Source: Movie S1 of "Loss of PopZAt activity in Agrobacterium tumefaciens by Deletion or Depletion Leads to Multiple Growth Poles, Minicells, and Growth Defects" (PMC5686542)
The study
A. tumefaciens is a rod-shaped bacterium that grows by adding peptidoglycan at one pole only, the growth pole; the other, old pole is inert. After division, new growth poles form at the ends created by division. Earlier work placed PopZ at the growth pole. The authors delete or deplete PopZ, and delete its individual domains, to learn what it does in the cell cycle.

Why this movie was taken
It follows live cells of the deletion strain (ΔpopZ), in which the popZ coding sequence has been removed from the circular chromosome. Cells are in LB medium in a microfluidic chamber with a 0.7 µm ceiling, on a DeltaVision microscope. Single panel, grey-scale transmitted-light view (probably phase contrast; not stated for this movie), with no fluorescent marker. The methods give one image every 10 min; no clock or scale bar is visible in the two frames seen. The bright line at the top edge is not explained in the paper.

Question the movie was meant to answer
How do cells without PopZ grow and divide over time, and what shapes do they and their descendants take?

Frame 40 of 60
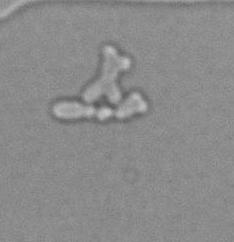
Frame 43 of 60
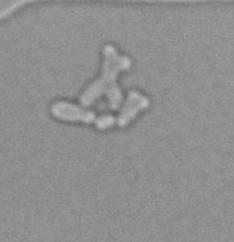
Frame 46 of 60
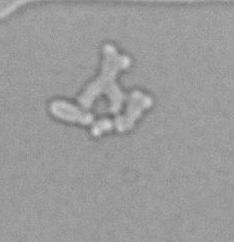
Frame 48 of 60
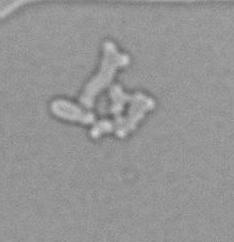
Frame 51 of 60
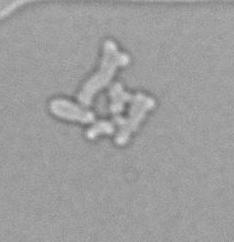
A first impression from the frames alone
With two division-made ends, the middle piece grows mainly from the end made by the later septum. Seen: the septum on the forked side closed first (about frames 38-40) and the one on the old-pole side closed later (about 41-43). The piece then sent out a knob from the later end, extended there, and split that end at frame 60. Established: in this species division-made ends become growth poles, but a normal cell has only one such new end, so the choice does not usually arise. Inference: the newest septum may win, perhaps because growth machinery left with the last divisome sits there. This cell is a natural test of whether the youngest pole is selected without PopZ. The inner end lies against the forked cell, so crowding is a rival explanation.

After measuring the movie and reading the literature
Double-cut bacterial fragment regrew from its last-cut end
One tiny piece of a mutant bacterium, cut off by two divisions about two movie frames apart, regrew almost only from the end made by the second cut; this fits the species' ordinary habit of growing from its newest end, but one cell cannot show that the order of the cuts decided it.

What cannot be decided comes first: there is one such fragment, so whether the order of the cuts chose its growing end is untested.

What is seen is sound. In this ΔpopZ lineage the unbranched daughter pinches at two places and frees a short middle piece. The fork-side neck thins first, from 5.0 to 2.4 px between frames 37 and 38; the old-pole-side neck is then still 6.7 px and reaches 1.5 px at frame 40. Brightness dips and contours agree. The lag is about two frames, roughly 10 min by the clock in Fig 3A. The paper calls the septations simultaneous, fair at 20-min panels. The piece trebles in area. A bright knob leaves its left, later-made end at frames 44-46, lengthens, and forks at frames 59-60. Left of the bend it grows from about 6 to 27 px by frame 58, right of it from about 11 to 15 px. The bend is not a fixed mark, so a little growth on the right is possible.

The likeliest reading is the ordinary cycle: each division retires the earlier end and makes the septal end the growth pole, which the authors say survives loss of PopZ. With longer gaps, 3 of 3 cells scored grow mainly from their newest end. One was measured: in the forked neighbour the fork tips stay about 11 px apart while the septal end moves from 22 to 59 px away. The other two were judged by eye. The first reader's statement that a normal cell does not face this choice is too strong, since a bud-side daughter carries an older division-made growth pole and a fresh septal end (inference). None of these cells tests a two-frame difference.

Evidence against a simple 'latest septum wins' rule comes from the later septum's other face: the old-pole daughter lengthens only 6% in 16 frames, with 24% more area, mostly its neck filling out. Of four septal faces, two grew strongly, and both look toward the old pole. Inherited direction thus predicts the same result as pole age. Crowding is weaker: both tips were equally enclosed before the knob appeared, and the forked cell's own end in the crowded gap grew at once. It may still steer the knob. Chance remains open.

Movies S2 and S3 hold no comparable piece. The source reports the elongation of this middle cell, but in the passages and figures read not which end grew or which septum closed first. What is new is that detail, in one cell.

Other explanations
1) Chance between two equivalent ends (about 0.25). One cell has a 50% chance of matching; not excluded.
2) Inherited direction or landmark (about 0.17). At each of the 2 septa, 1 of 2 faces grew strongly (2 of 4 in all), and both growing faces look toward the old-pole side. FOR: explains all three fragments without the 2-frame lag. AGAINST: the old-pole cell may just be inactive. Inseparable from pole age here, because the later septum is also the one nearer the old pole.
3) Crowding (about 0.1). FOR: from f46 the right tip lies 5-9 px from the growing forked cell (8-20% of a 12-px disc occupied, f46-53), the left tip >=12 px clear; the knob turns into open space. AGAINST: at f41-43, before the knob, both tips were equally enclosed (0.17-0.20 left, 0.17 right; 2.3-4.6 px left, 4.1-5.3 px right); the forked cell's own end in that same right-hand gap grew at once; and the left clearance is partly a result of growing. Values at f44-45 are invalid (mask merged). Crowding may set the knob's direction without choosing the end.
4) Imaging or segmentation artefact (<0.03): excluded by persistence over 15 frames, threefold area and a stable stage.
Not testable here: divisome or FtsZ remnants, DNA content, new-wall position (no marker in the movie).

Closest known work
Nearest: PMC5686542, the source (opened). Same cell, double septation and elongation of the middle cell; calls the septations simultaneous and does not name the growing end. Left as new: the 2-frame closing order and the one-ended growth from the later end, in 1 cell.
PMC5553026 (opened passages): ΔpopZ A. tumefaciens; growth-pole splitting; in mChy-PopZ cells PopZ moves from old to new pole after division; PdhS1 and DivJ mark old poles without PopZ and avoid actively growing poles. No piece with two fresh ends in the passages read.
PMC7822825 (opened passages): S. meliloti RgsS and amidase AmiC are needed to select the new pole reliably; candidate landmark mechanism; ordinary two-way division.
PMC11025332 (opened): Bdellovibrio non-binary division gives offspring with two new poles; RomR marks future invasive poles before division. Same logical problem; other species; not growth-pole choice.
PMC5900048 (opened passages): min mutants of A. tumefaciens with multiple constrictions; no middle-piece end choice in the passages read.

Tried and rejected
Axis-profile dips depend on threshold, so neck widths and contours were added. Threshold 6 broke the piece up at f52 and f56-57, so threshold 4 is quoted; at f44-45 threshold 4 merged it with the forked cell and those values were dropped (threshold 6 gives 19.8 and 21.3 px there). At threshold 6 the old-pole mask is hollow in many late frames and was not used. Searched Movies S2 and S3 for a second middle piece: none. A faint thread near the right tip at f59-60 could be a neighbour's edge or late growth; not interpreted. No separate test of the frame interval beyond comparing Fig 3A panels with the movie by eye.

